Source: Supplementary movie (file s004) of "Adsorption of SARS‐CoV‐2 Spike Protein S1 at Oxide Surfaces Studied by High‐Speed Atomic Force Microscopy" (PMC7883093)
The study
The authors use high-speed atomic force microscopy (HS-AFM) in liquid to follow recombinant SARS-CoV-2 spike protein subunit S1 at two very smooth single-crystal oxides, Al2O3(0001) and TiO2(100), models for the native oxides on metal objects. They compare three electrolytes.

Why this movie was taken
It is the Al2O3(0001) case in the electrolyte without added salt: 5 µg/ml S1 in 10 mM Tris, pH 7.5. There are no cells and no fluorescent labels. It is a single panel, a topography map of 1 × 1 µm; colour codes height, presumably brighter for higher, but the movie's height scale is not stated. The 0 s image is the cleaned substrate in buffer before protein; the first scan with protein began 120 s after injection. Each scan took 51.2 s (10 Hz line rate, 512 × 512 pixels). Streaks and drift can be imaging artefacts. The clock is printed in seconds; scale bar 200 nm.

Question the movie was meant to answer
Does the surface change after S1 is added, and if so how, and with what time course?

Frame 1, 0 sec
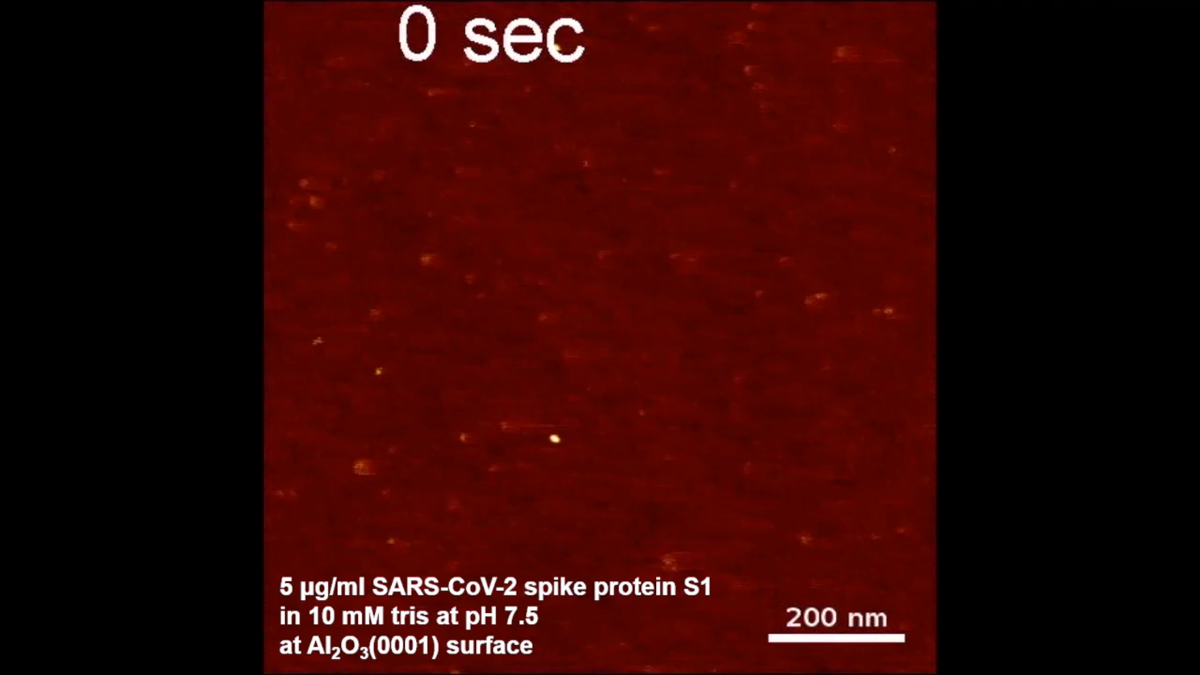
The system is a protein meeting a mineral surface: S1, the receptor-binding subunit of the SARS-CoV-2 spike, and an Al2O3(0001) crystal standing in for the oxide skin on metal objects. On the virus, S1 forms the outer part of the spike and carries the domain that binds ACE2. Here it is a free, recombinant glycoprotein, expected to be roughly 10 nm across, that must diffuse to the oxide and stick without a membrane or receptor. Attachment would depend on charge, hydrogen bonding, surface hydration and any unfolding on contact. With only 10 mM Tris, charges are weakly screened, so electrostatic attraction or repulsion should reach a few nanometres. The experiment asks whether S1 accumulates, and how fast.

At this point no S1 is present, and the oxide is essentially bare: the terrain is flat and nearly uniform, with a few scattered low specks and one clearly taller particle roughly 15 nm wide. None of these can be S1; they are probably residual contamination or small surface defects, and the faintly streaked ones may be loosely held material pushed by the tip. Because some are as small as a protein, adsorption will have to show as a rise in their number or coverage, not as isolated spots.

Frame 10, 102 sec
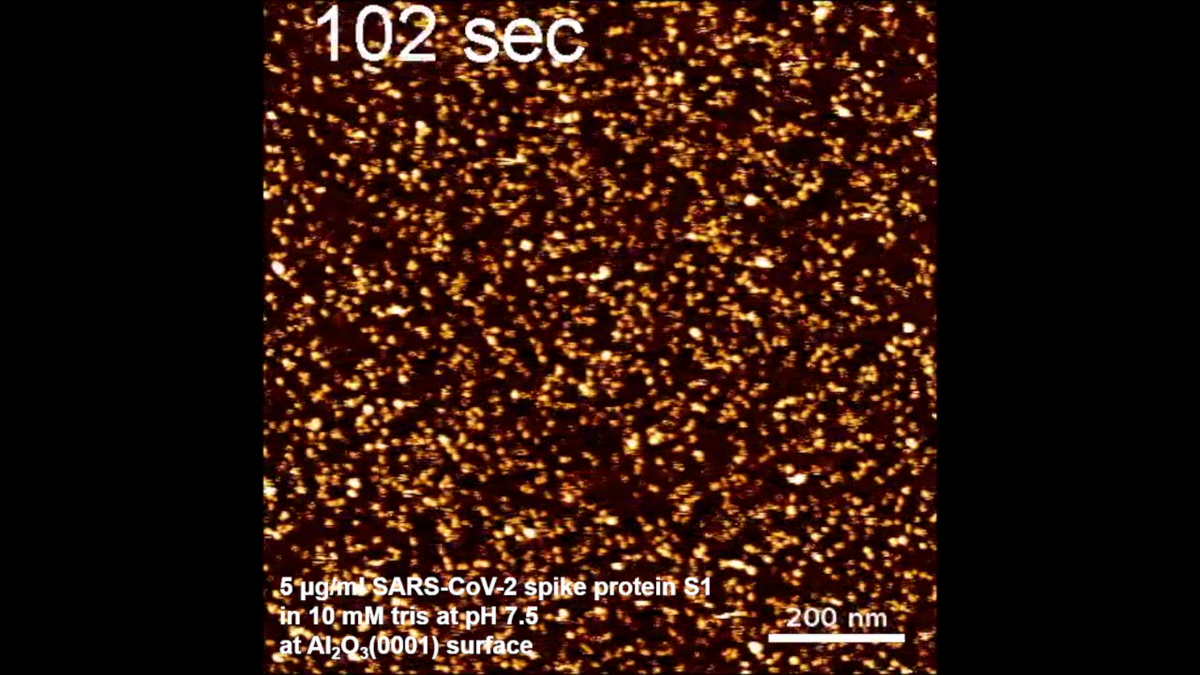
S1 has adsorbed densely to the alumina: the nearly bare oxide now carries roughly 1,700 separate globular particles per square micrometre, mostly 10-15 nm wide, about the size expected for single molecules after broadening by the tip. The fewer, larger, taller ones are probably small S1 clusters. The layer is incomplete, with bare oxide left between molecules and no ordered packing, which suggests attachment at many sites rather than growth from a few nuclei.

Most of this arrived before or during the first protein scan, since the particle density is the same at 51 and 102 s. Because imaging began 120 s after injection, the printed clock probably understates the exposure time. At this concentration, diffusion alone could deliver roughly a couple of thousand molecules per square micrometre in two minutes, so a high sticking probability is plausible. Weakly screened attraction probably helps: in the study's movies with added salt, the same oxide carries only about 200-560 particles per square micrometre at 51 s.

Many single molecules are already immobile. After about 120 nm of shared drift, roughly half of the small particles from 51 s lie at the same sites at 102 s, about four times chance.

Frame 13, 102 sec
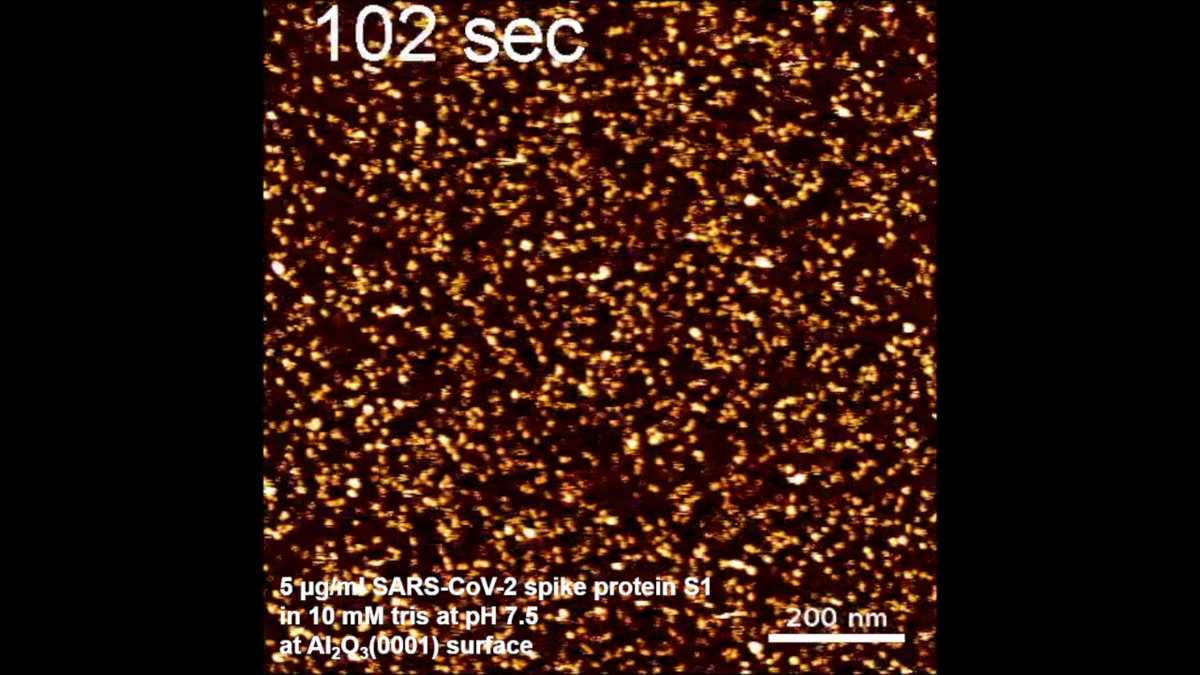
The S1 layer cannot be said to have changed or held still here: the clock stays at 102 s and every particle keeps its exact place and outline, because this is the same scan held on screen. The match is therefore not evidence that the molecules are immobile or that adsorption has reached a plateau.

The single scan does give a hint about binding strength. Scan lines are about 2 nm apart and 0.1 s each, so the tip needs roughly half a second or more to build up one 10-15 nm molecule. Most S1 particles appear as compact, complete spots, so they stayed attached at least that long despite the tip. A minority look ragged or comb-like, broken from line to line; these are probably more loosely held molecules that wobble, shift or are pushed during imaging, though unstable tip tracking could look similar. Whether molecules exchange or more S1 arrives needs the next scan.

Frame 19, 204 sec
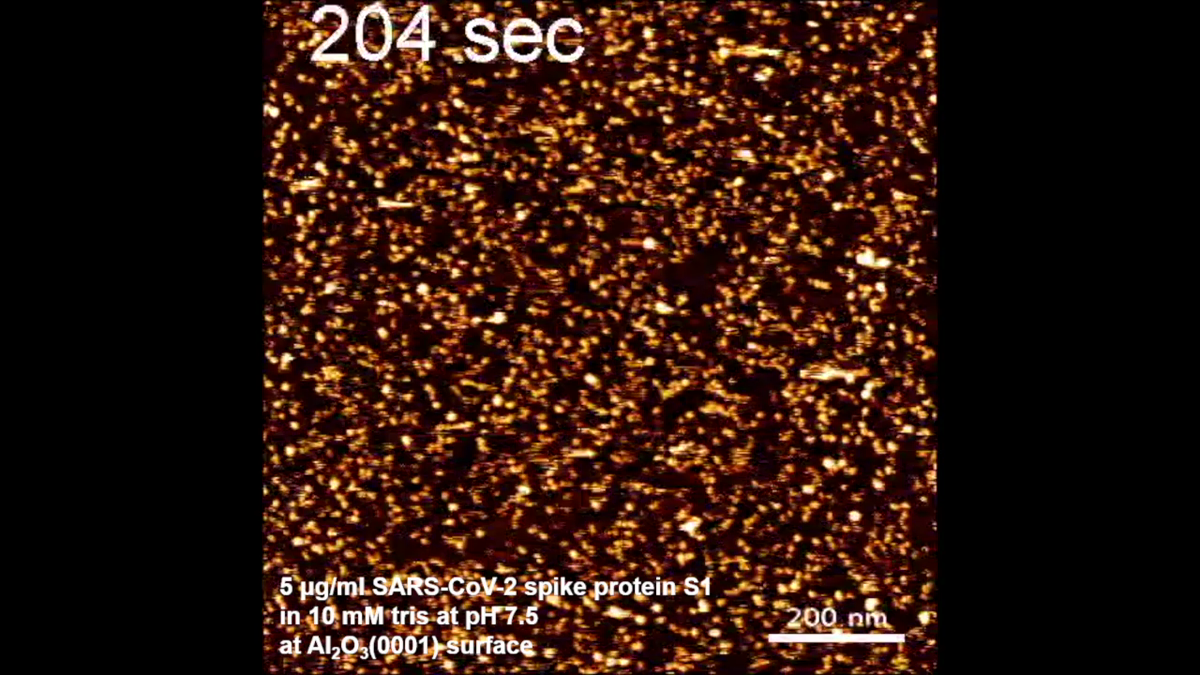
The S1 layer is still taking on protein, but far more slowly than in the first minutes. Molecules are modestly more crowded at 153 s than at 102 s, by 5-10%, with no further gain by 204 s, and bare oxide remains between them. Slowing uptake is probably partly due to occupied sites and, with weak salt screening, mutual repulsion between bound molecules, though a depleted supply near the surface could do the same.

Many single molecules hold their sites. Once the shared drift of roughly 80-90 nm per scan is allowed for, about half of the small particles in one scan are found at the same place in the next, around four times more than chance. The others may have hopped, detached or been replaced, but uneven imaging also loses particles, so the exchange rate stays unknown.

Several taller S1 clusters keep their spacing through all three scans, so they are anchored for at least 100 s. Beside one of them, an elongated structure about 100 nm long appears by 153 s and survives to 204 s, so it is probably an attached aggregate rather than a one-off streak. Many small particles look more ragged at 204 s, which may be poorer tip tracking.

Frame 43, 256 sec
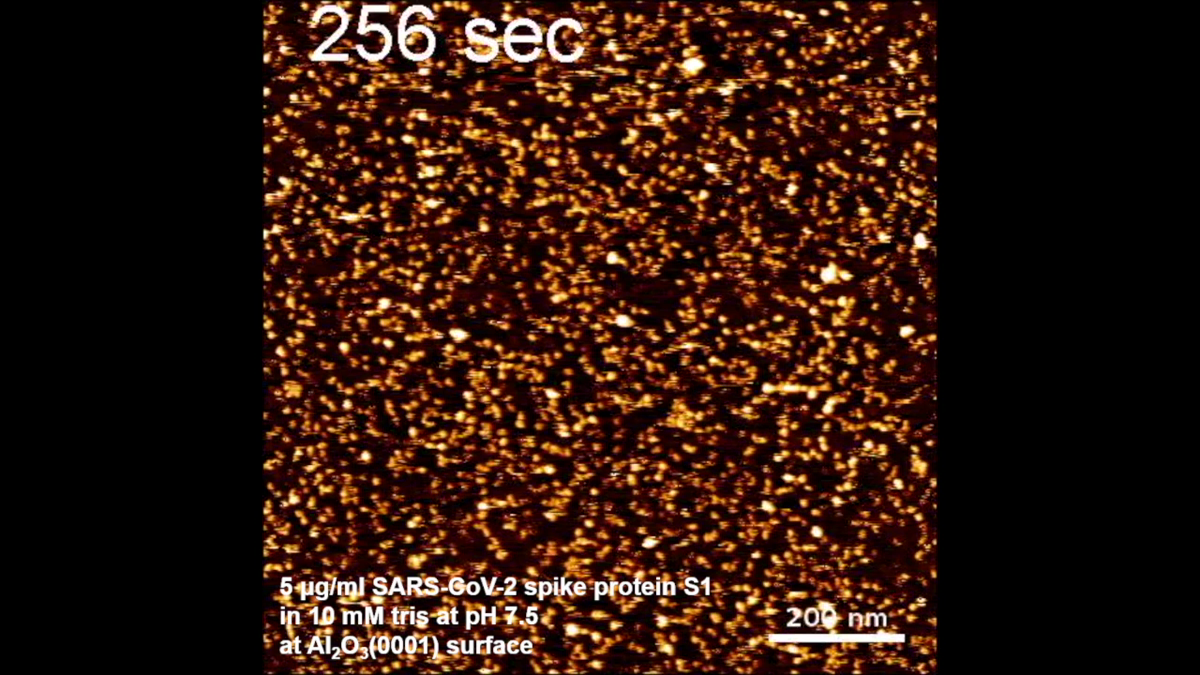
The S1 layer is filling slowly at most: any gain in particles between the scans at 204 and 256 s is no larger than the scatter between scans, and bare oxide remains between molecules. Fast uptake has ended, perhaps through a shortage of easy sites, repulsion between neighbours or a thinned supply near the surface. Arrivals nearly balanced by departures would look the same.

The molecules are imaged as rounder, more complete spots than at 204 s, so much of the raggedness noted then was probably unstable tip tracking rather than loosening. About half of the small particles again lie at their 204 s sites, far above chance, so a large part of the layer is immobile on this time scale. An object drawn as a long streak near the start of the 204 s scan is now a compact cluster, which also fits a tracking effect.

After about 60 nm of drift, several tall clusters and the larger bare patch beside two of them keep their arrangement, so these aggregates remain anchored. The elongated aggregate persists too but is slimmer; tip tracking could explain this, so it need not have lost protein.

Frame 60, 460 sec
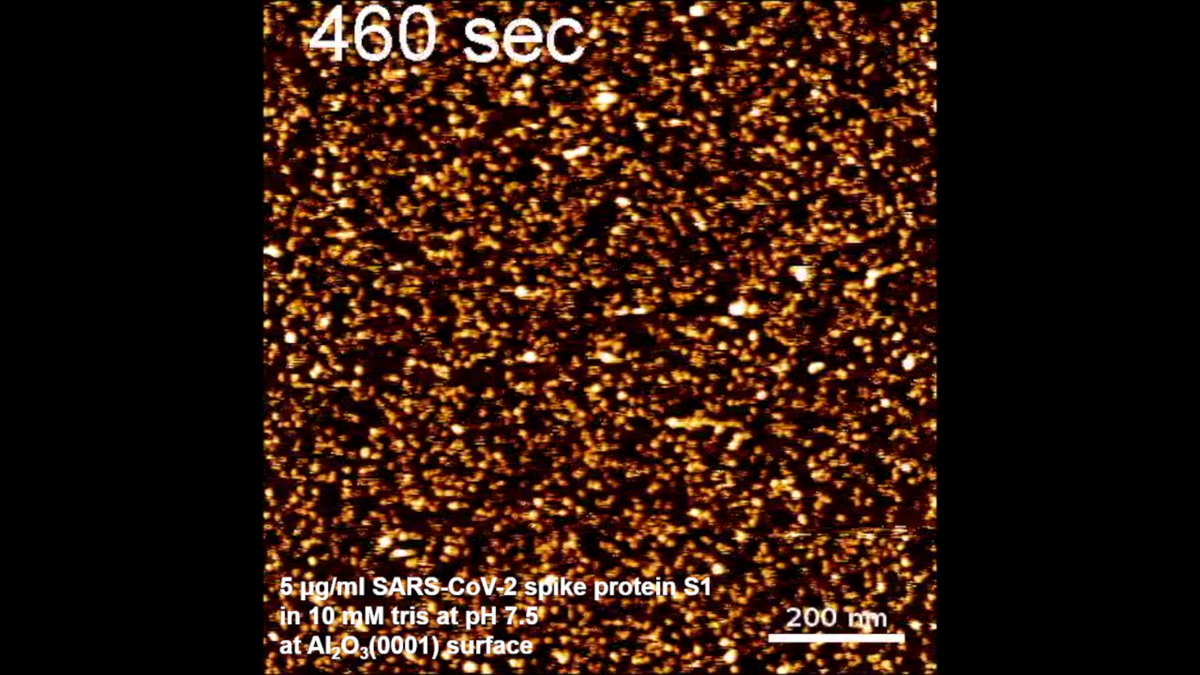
The S1 layer keeps filling in slowly over four more scans: the density of single molecules rises by about 5-7% from 256 to 460 s, and the largest bare gaps shrink. The same patch of oxide shows this gain, so it does not come from drift bringing in a denser area. Bare oxide still shows between molecules, and the fast uptake of the first minutes has not resumed. Late arrivals probably have to find the remaining gaps, which would make uptake slow.

Most aggregates are firmly held. After about 145 nm of common drift, many tall clusters keep their spacing, and the elongated aggregate with its neighbouring cluster is still there, at least 300 s after it appeared.

Two exceptions show the layer is not frozen. A tall cluster lies about 40 nm nearer its large neighbour from 358 s onward, displaced along the scan direction, so the tip probably pushed it, although loss of one cluster and arrival of another would look similar. A second cluster appears by 307 s and persists, probably added from solution or assembled from bound S1. Many single molecules also stay put: above four in ten are still at their 256 s sites, against about one in eight by chance.

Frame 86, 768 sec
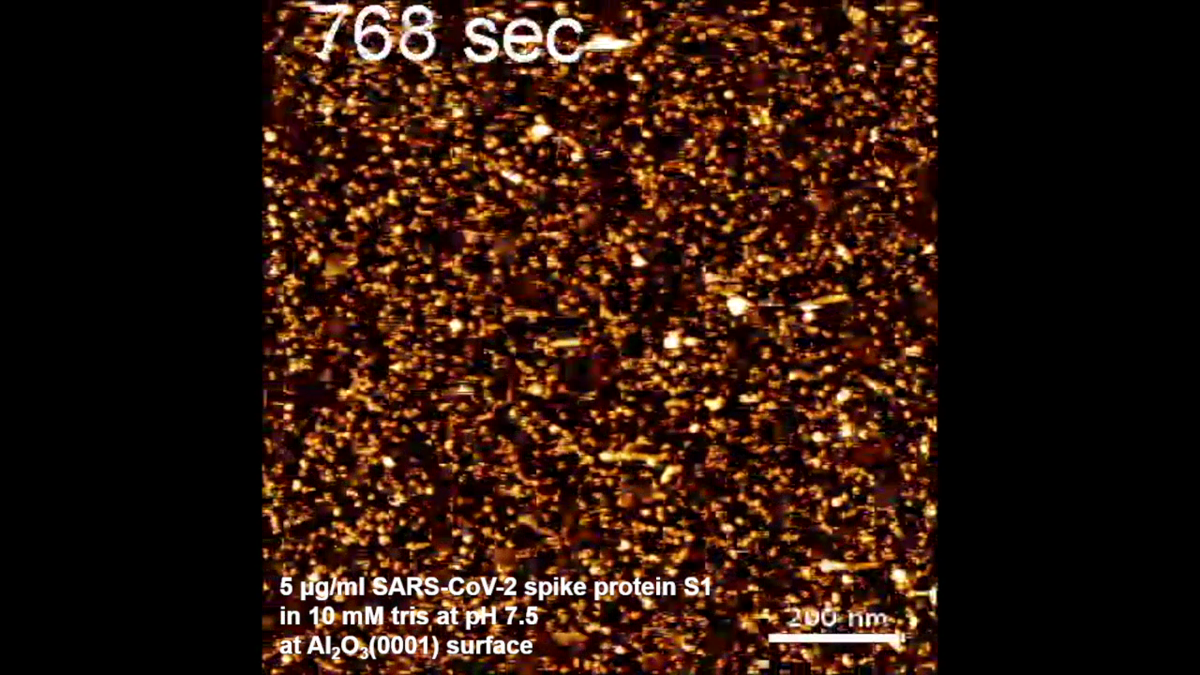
The S1 layer is still filling slowly through six more scans: by 666 s the density of single molecules is about 5% above 460 s and roughly 10% above 256 s, in the same patch of oxide, and large bare gaps are rarer. The particles keep the same apparent width, so a sharper tip is an unlikely cause. Raggeder outlines vary from scan to scan and do not show loosening or unfolding.

The large aggregates are strongly anchored: several tall clusters and the elongated aggregate keep their spacing over about 105 nm of shared drift, and the elongated one, still nearly 100 nm from head to neighbouring cluster, has lasted more than 600 s under the tip. Another aggregate nearby, a compact head with a slightly tilted arm about 60 nm long, also holds its place.

Weaker attachment may show at the margins. A streaky patch appears beside one large cluster by 563 s and persists to 768 s, probably S1 loosely bound to the cluster or dragged there by the tip. One smaller tall cluster, steady to 717 s, is not drawn at 768 s. It may have moved or detached, but poor tracking or coding of one scan could equally hide it.

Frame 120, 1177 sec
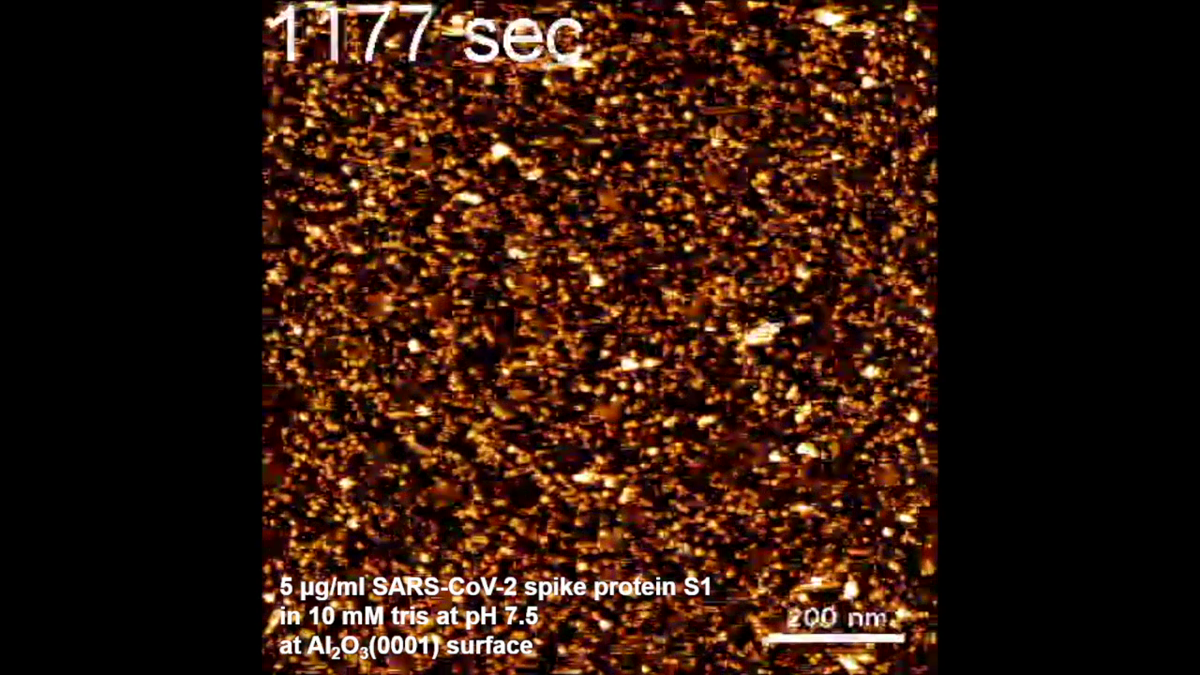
The S1 layer finishes its slow filling in this interval: the density of single molecules rises a further 5-8% by 870 s, about a fifth above its 256 s value, and shows no further gain by 1075 s. Few gaps now lie more than 20 nm from a molecule, so the remaining free sites may be too small, unsuitable or electrostatically shielded.

The clearest change is in the aggregates. The largest tall cluster near the centre keeps its place through 1075 s, looks reduced at 1126 s, and its site is empty at 1177 s. About 100 nm away along the scan direction, the head-and-arm aggregate has become a broader, brighter, comb-edged mass. The tip probably dislodged the cluster and swept it into this aggregate, although detachment of one and separate growth of the other would look similar.

The older elongated aggregate also shortens: its head lies about 73 nm from the fixed neighbouring cluster at 870 s and 68 nm at 1177 s, against nearly 100 nm before. Its head has shifted along the scan direction, probably pushed by the tip.

Other tall clusters keep their spacing over about 70 nm of shared drift. The small cluster missing at 768 s is back at its site by 870 s, so it had not left.

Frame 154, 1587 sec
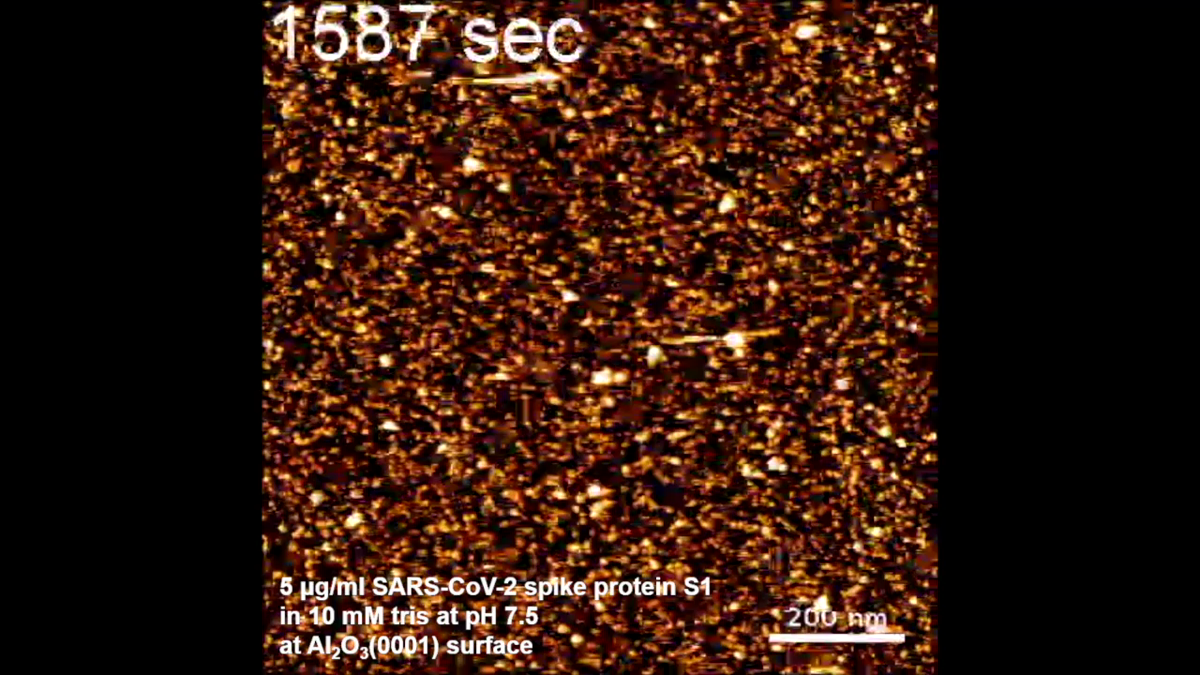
The S1 layer has now reached a steady level: single-molecule density differs by only a few percent from that at 870-1075 s, and small dark gaps remain. Many of the same molecules are still in place, so this is largely a stationary layer with slow turnover or rearrangement, not free exchange.

The aggregates continue to rearrange. By 1228 s the comb-edged mass is a compact tall cluster with thin extensions on both sides. One is the arm that was there before the merger, with the same slight tilt; the other, pointing toward the vacated site, is new and is probably S1 drawn out by the tip. Both persist to 1587 s. By 1331 s a second cluster sits about 120 nm away, near the vacated site. It may be a fragment the tip pulled off, so the merger was perhaps incomplete; arrival from solution is equally possible.

Another cluster appears by 1228 s, roughly 200 nm away across the scan lines, and stays for over 350 s. That position makes tip-pushing less likely and new attachment more so. The older elongated aggregate contracts further, its head closing from about 57 to 30 nm from its fixed neighbour. Other tall clusters hold their spacing over about 45 nm of shared drift.

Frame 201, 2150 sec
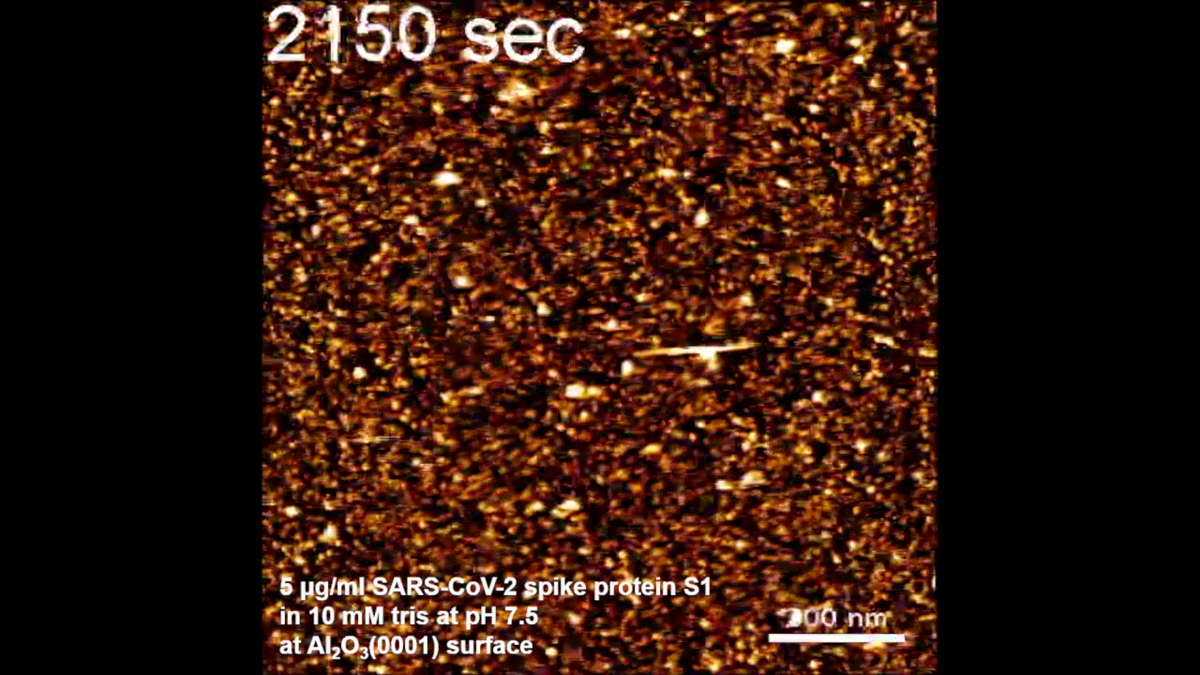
The S1 layer stays at its steady level for another 560 s, with change still confined mainly to aggregates. Molecular outlines look more smeared along the scan direction at 2150 s, but 1945 s looks similar and 2048 s sharper, so this is probably tracking rather than spreading or unfolding.

One aggregate probably gained S1: a faint feature at 1587 s is a compact, taller cluster by 1740 s and remains so to 2150 s, although rearrangement of bound molecules could do the same. Another, near the scan start, changes from a long streak into fragments by 1843 s and a broad patch by 2150 s, suggesting loosely held protein.

The cluster with thin extensions keeps them at about 190 nm overall, with the same slight tilt across scan lines. That favours an attached elongated aggregate over tracking loss alone, though repeated tip-dragging remains possible. Both later-appearing neighbours persist, and most tall clusters keep their spacing over about 40 nm of shared drift.

